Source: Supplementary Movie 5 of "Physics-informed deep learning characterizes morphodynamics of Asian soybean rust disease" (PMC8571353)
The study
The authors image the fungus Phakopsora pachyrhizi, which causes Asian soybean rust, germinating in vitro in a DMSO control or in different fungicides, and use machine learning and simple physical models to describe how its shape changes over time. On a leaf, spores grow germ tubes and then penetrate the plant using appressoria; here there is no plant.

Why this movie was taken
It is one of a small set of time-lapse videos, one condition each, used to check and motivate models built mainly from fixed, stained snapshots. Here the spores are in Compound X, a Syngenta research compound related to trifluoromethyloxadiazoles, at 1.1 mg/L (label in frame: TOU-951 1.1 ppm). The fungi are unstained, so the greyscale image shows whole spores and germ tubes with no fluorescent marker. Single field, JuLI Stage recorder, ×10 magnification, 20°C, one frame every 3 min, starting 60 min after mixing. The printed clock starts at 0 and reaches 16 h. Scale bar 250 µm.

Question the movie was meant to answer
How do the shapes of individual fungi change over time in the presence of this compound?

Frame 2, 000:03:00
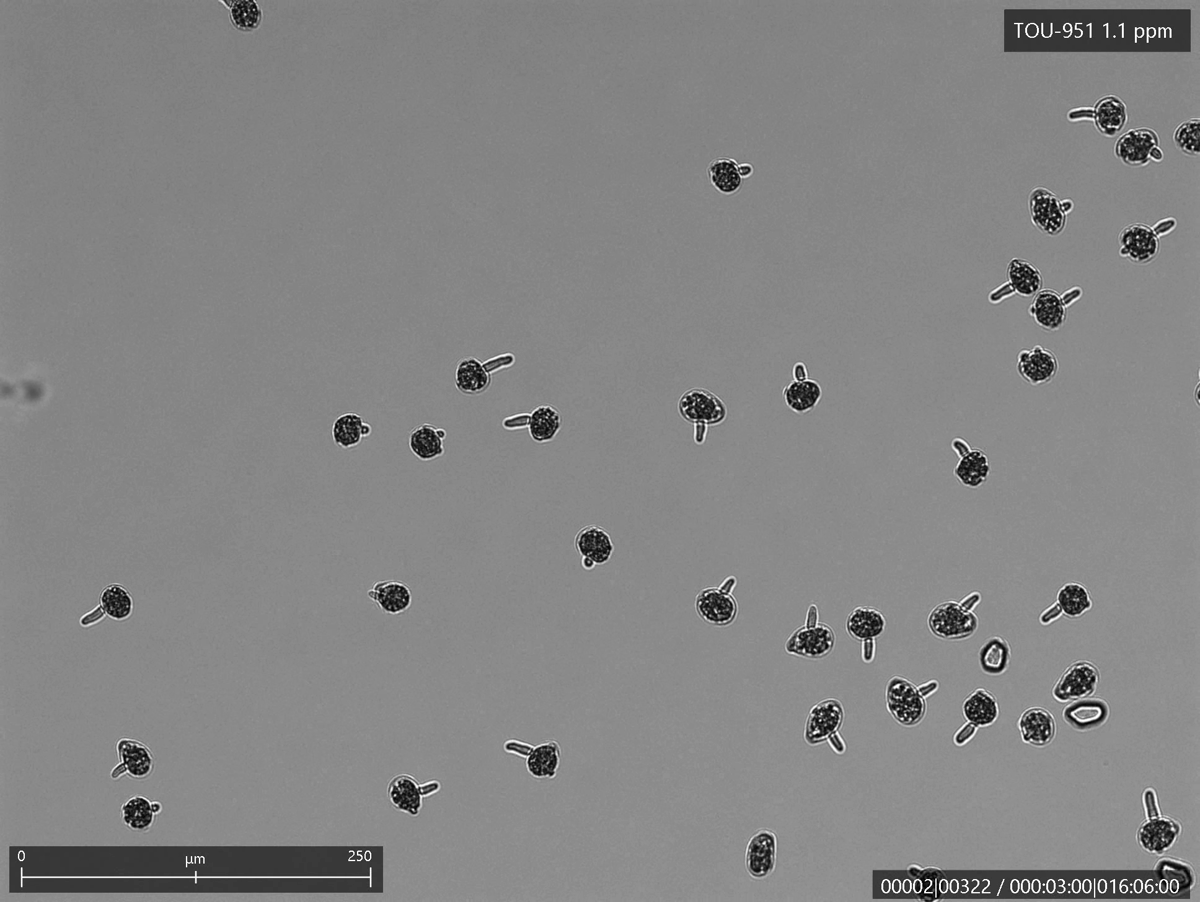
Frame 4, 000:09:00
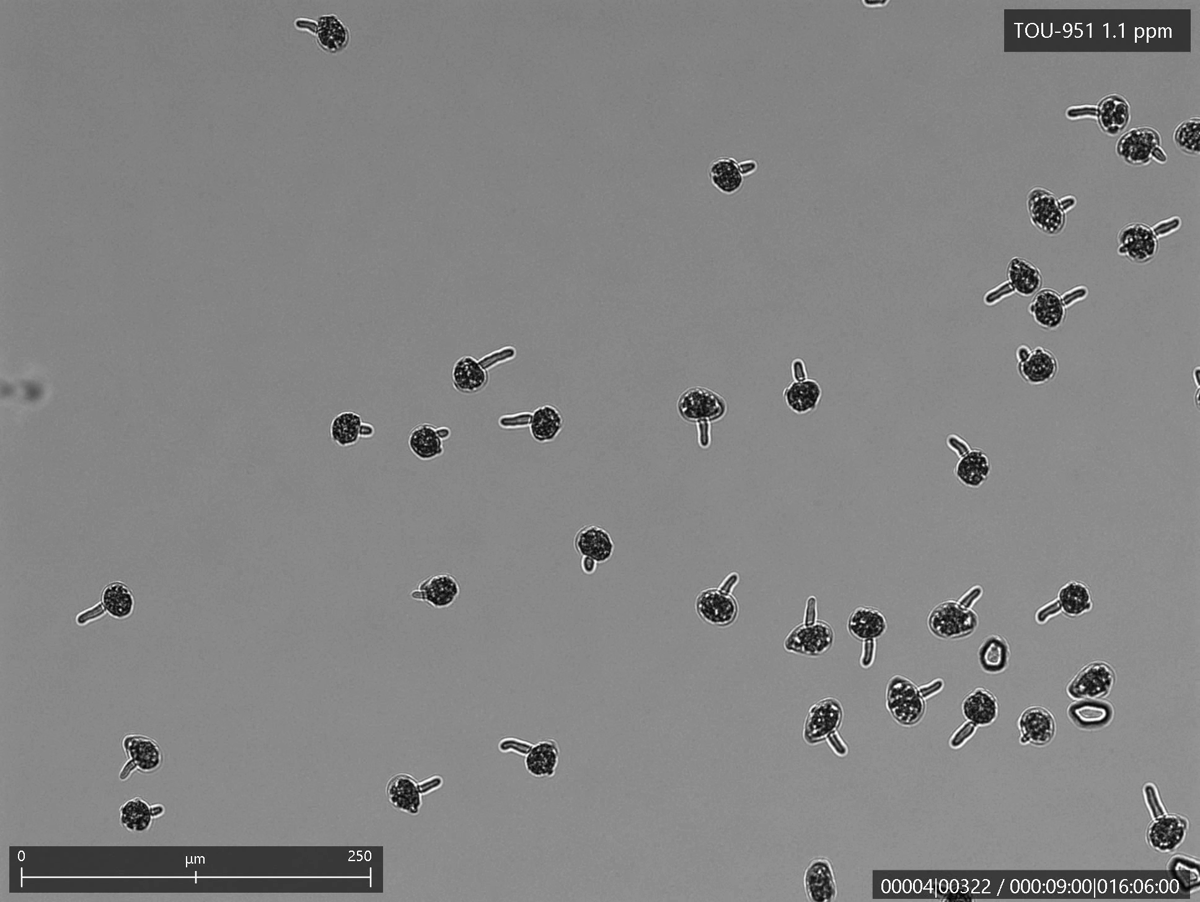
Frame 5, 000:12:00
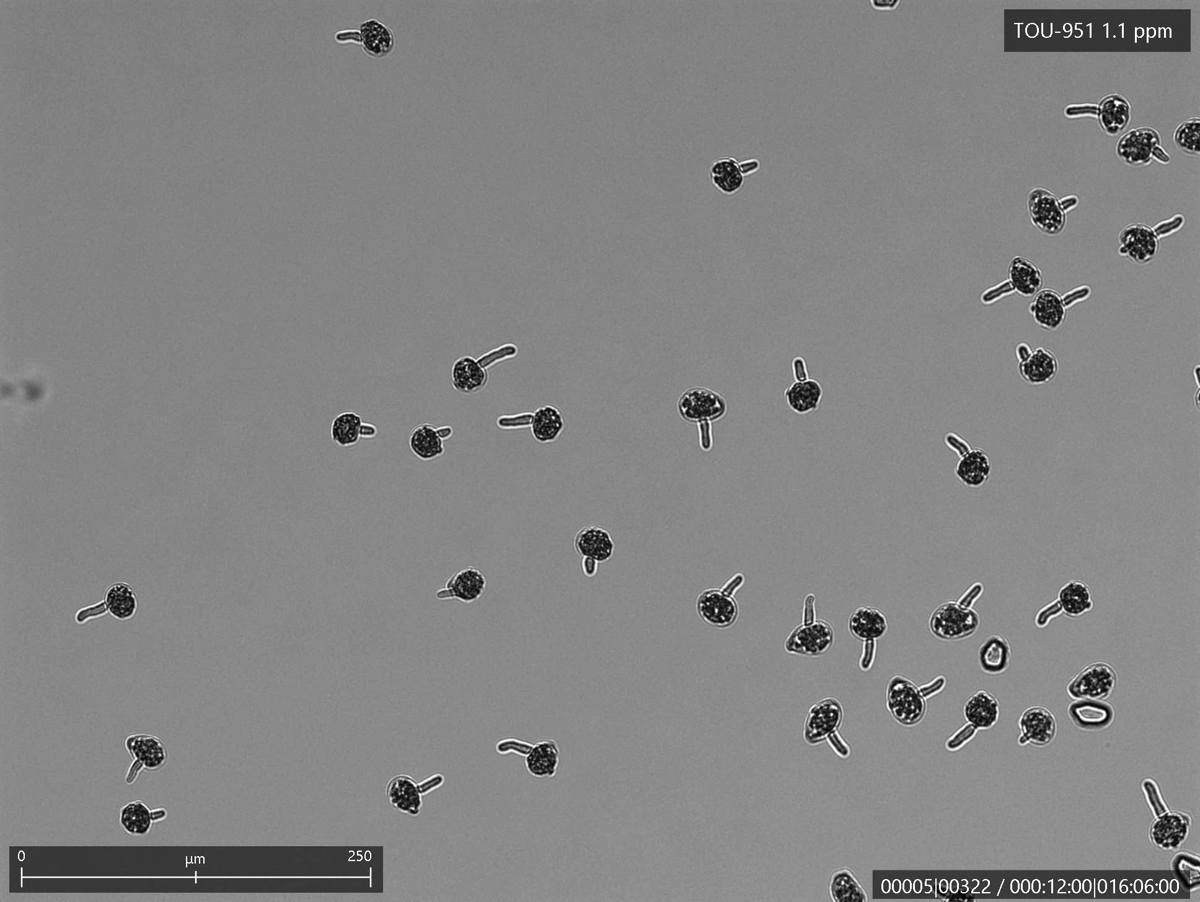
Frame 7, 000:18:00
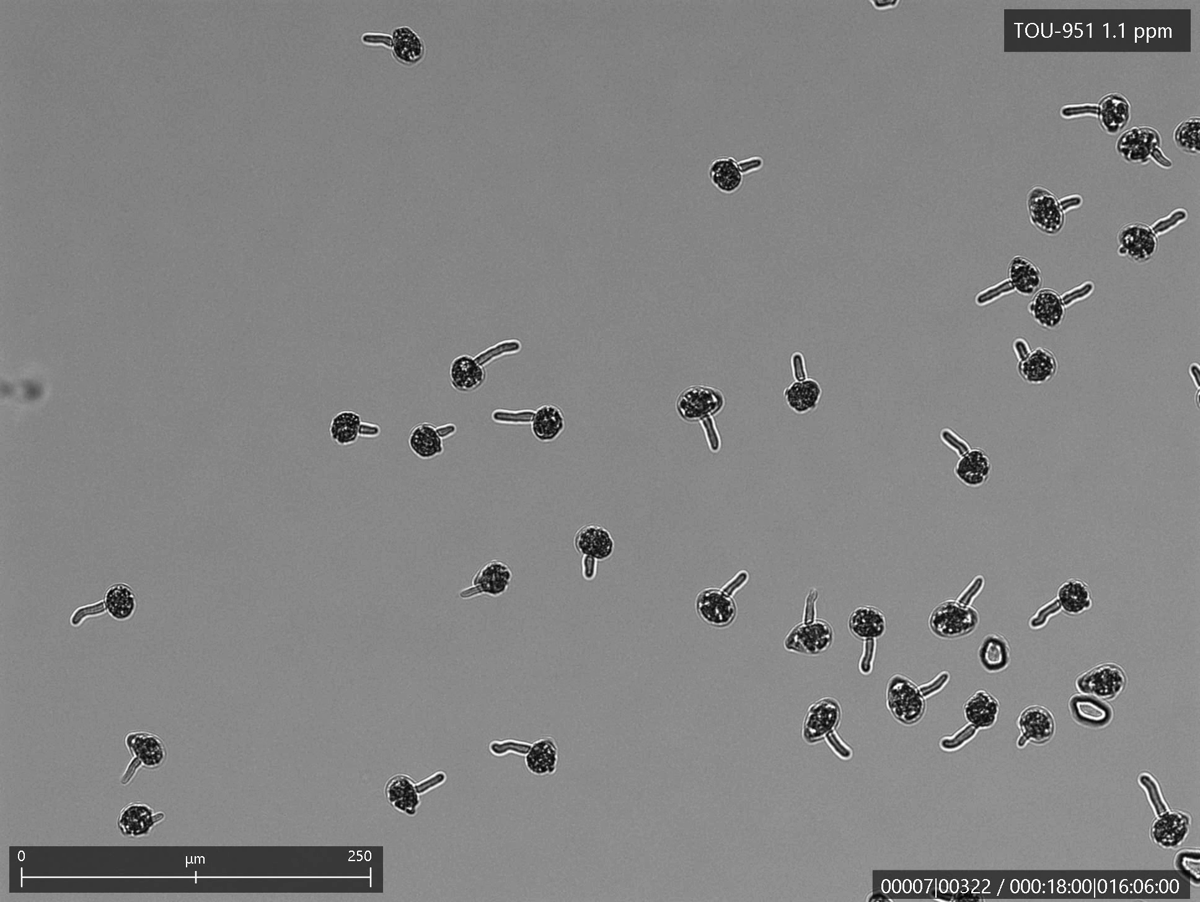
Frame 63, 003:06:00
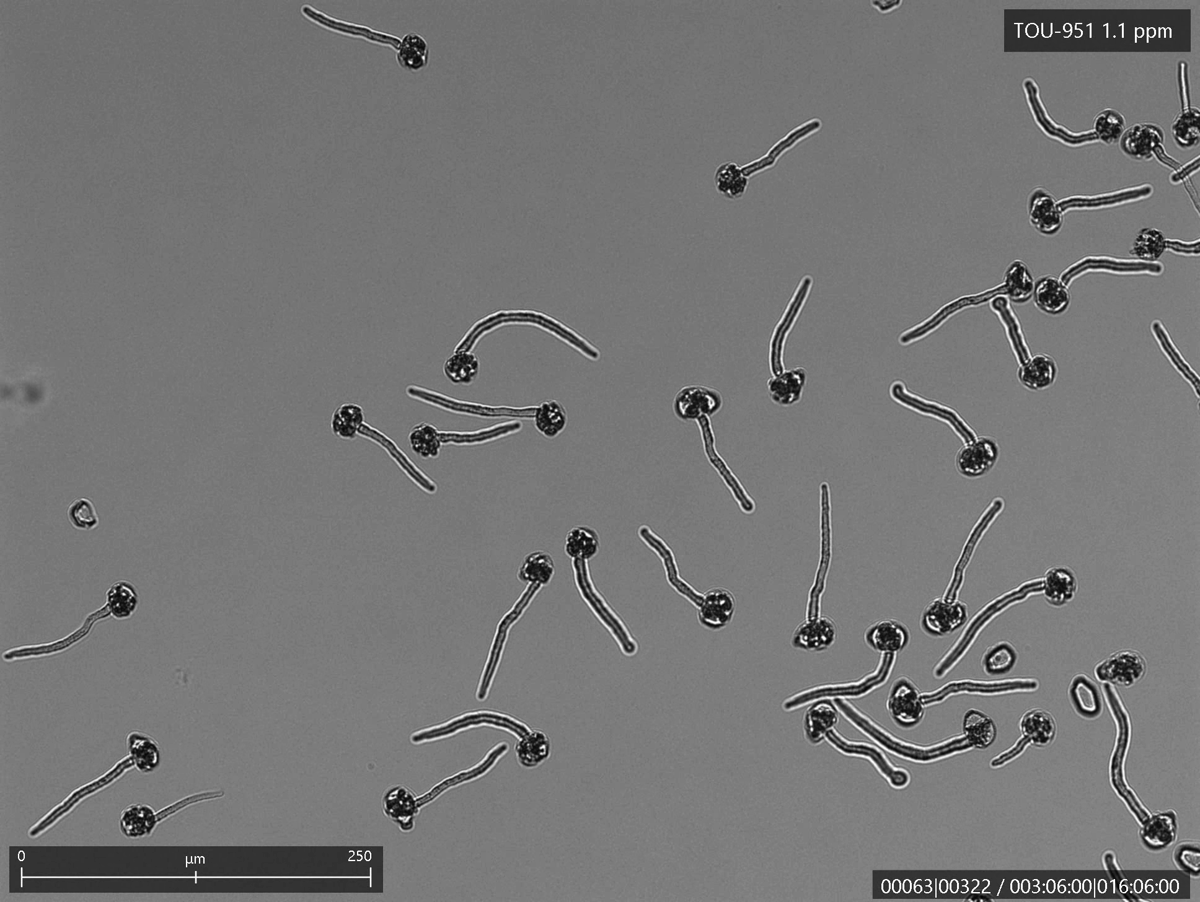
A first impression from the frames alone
Tubes of very different length and start time stop at about the same clock time. Seen: late-starting short tubes and long early tubes all extend up to about frames 28-37 and are nearly fixed by about frame 46. The shortest ends near 30 µm or less and the longest near 110 µm. The kymograph also shows one spore body ceasing to move at about frame 42. Inference: the stop seems set by elapsed time since wetting or dosing, not by a target length or by each cell's own reserves. That would fit a shared clock, such as running out of a pre-made set of transcripts or proteins that the compound prevents from being renewed. It would also fit a threshold of compound uptake. A developmental programme timed from germination should instead let late starters stop later.

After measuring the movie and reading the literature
Drugged rust germ tubes stop growing nearly together
In one field of soybean rust spores treated with a research compound, 17 of 19 measured germ tubes lost half their speed within the same 24 minutes, although they had started up to half an hour apart and ended at very different lengths; untreated tubes stopped over a wider span of time.

Four tests that this claim needs are missing: a second field with Compound X, staggered dosing, a late-germinating cohort, and the stop-versus-start relation in DMSO. What follows concerns 19 uncrossed tubes in one field.

Those tubes grow steadily, then slow sharply. Half-speed is reached at a median of frame 33, about 156 minutes after mixing, SD 9 minutes; 17 of 19 fall within frames 29-37. End lengths run from 33 to 118 µm. At frame 46 tubes are at 95% of final length and creep a further 5 µm or so. The slowdown is more synchronous than its completion: with a 20%-speed criterion the SD is 17.6 minutes.

Tubes that emerged later did not stop later. The slope of stop on start is -0.28 (95% CI -0.77 to 0.21), and -0.24 (-0.74 to 0.27) with start taken only from frames 3-22; a fixed growth period would give 0.5-1.5. The six earliest starters led the six latest by about 21 minutes, yet stopped at frames 34 and 33. Shuffling durations or stop lengths among cells would scatter the stops by 13.5-21 or 23-45 minutes.

Several measurements pull the other way. An earlier fit gave a break SD of 17.8 minutes. Stop time rises with length (r=0.69), largely through two tubes: the shortest, which was slow rather than late and stopped first, and the longest, which stopped last. Start times span only 33 minutes, since nearly all spores had germinated by frame 3.

In DMSO, tubes stop later and more widely: median frame 43.5, interquartile range 35-54, against 33.5 and 32-36 in X by the same filtered tip tracker; without filters the contrast vanished among false tips. DMSO tips then swell and the tubes empty; in X they keep their contents and at most form a small bulb.

So a time counted from wetting or dosing fits these tubes better than a programme counted from germination or a set length. Which clock, and why, is untested. The authors call X a histone deacetylase inhibitor with an unexplained effect; exhausted transcripts are a guess. A hydration-timed developmental switch that X leaves incomplete, or a change within this well, remain possible.

The source paper, the only paper opened, reports stunting at a common place in shape space, models growth as linear, and plots length only to about 160 minutes, as the slowdown is under way. Searches found no report of a common stop time, but the compound's own paper was not read.

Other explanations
1. Fixed growth period from germination: predicts slope near 1; CI upper limit 0.27. Under 5% for these 19 tubes.
2. Target length: end length varies 3.6-fold; shuffled lengths predict 23-45 min SD. Under 5%.
3. Normal end of elongation timed from hydration, with X blocking completion of the appressorium: some DMSO tubes stop as early (6 of 22 in frames 29-37) but most later. DMSO stop-start relation not measured. About 20%; it shares the time-since-wetting clock with the best explanation.
4. Per-cell reserve depletion: contents remain visible after arrest, but the r=0.69 of stop with length leaves some room for per-cell vigour. About 10%.
5. Well-wide event (temperature, oxygen, light): no brightness jump; DMSO and C tips continue past this clock time, but they are other wells and I do not know that they shared a run. About 10%.
6. Synchronous germination alone: the narrow cohort (start SD 9.4 min) contributes, but durations shorten in later starters (slope -1.28 +- 0.23; partly built in, since duration is stop minus start).

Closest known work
Nearest opened: the source paper, PMC8571353. Same movie; it reports stunting at a common shape location and similar growth rates. What is left as new: per-cell stop times and the finding that in 19 tubes the stop does not follow the start.
Not opened: Winter et al. 2020, Pest Manag Sci, trifluoromethyloxadiazoles as HDAC inhibitors against soybean rust (seen only as a reference); the most likely place for a germ-tube arrest to be described, content unknown to me.
Not opened, search openings only: PMC8593672 and PMC8265625, HDAC genes in rice blast regulate growth and development, different fungus, genetic, no arrest timing in the openings; PMC2386484, gene expression in germinating wheat stripe rust spores, no drug or arrest timing in the opening.
Four searches returned no opening that reports germ tubes stopping at a common time regardless of start. No paper other than the source was read.

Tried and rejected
Frame differencing: swamped by stage jitter. First registration run returned nothing; a simpler one worked. Broken-stick-plus-exponential fit: break SD 17.8 min, slope 0.19, r=0.62 with length at the break; it set the break too early in gradually slowing tubes, included a wrong jump in track 17, and gave unusable errors for three tubes; replaced by half-speed, a choice made after seeing that fit. A script failed on an import. Whole-germling tracking failed in DMSO and Compound A. The unfiltered tip tracker picked up false tips (SD 36 min in X, 41 min in DMSO, i.e. no contrast), so speed and displacement filters were added. Compound C, nine selected tracks: stop-start slope 2.0 +- 0.8, p=0.048, a hint only. The share of length explained by speed x (frame 33 - start), 84%, is partly arithmetic because speed and start come from the same curves.

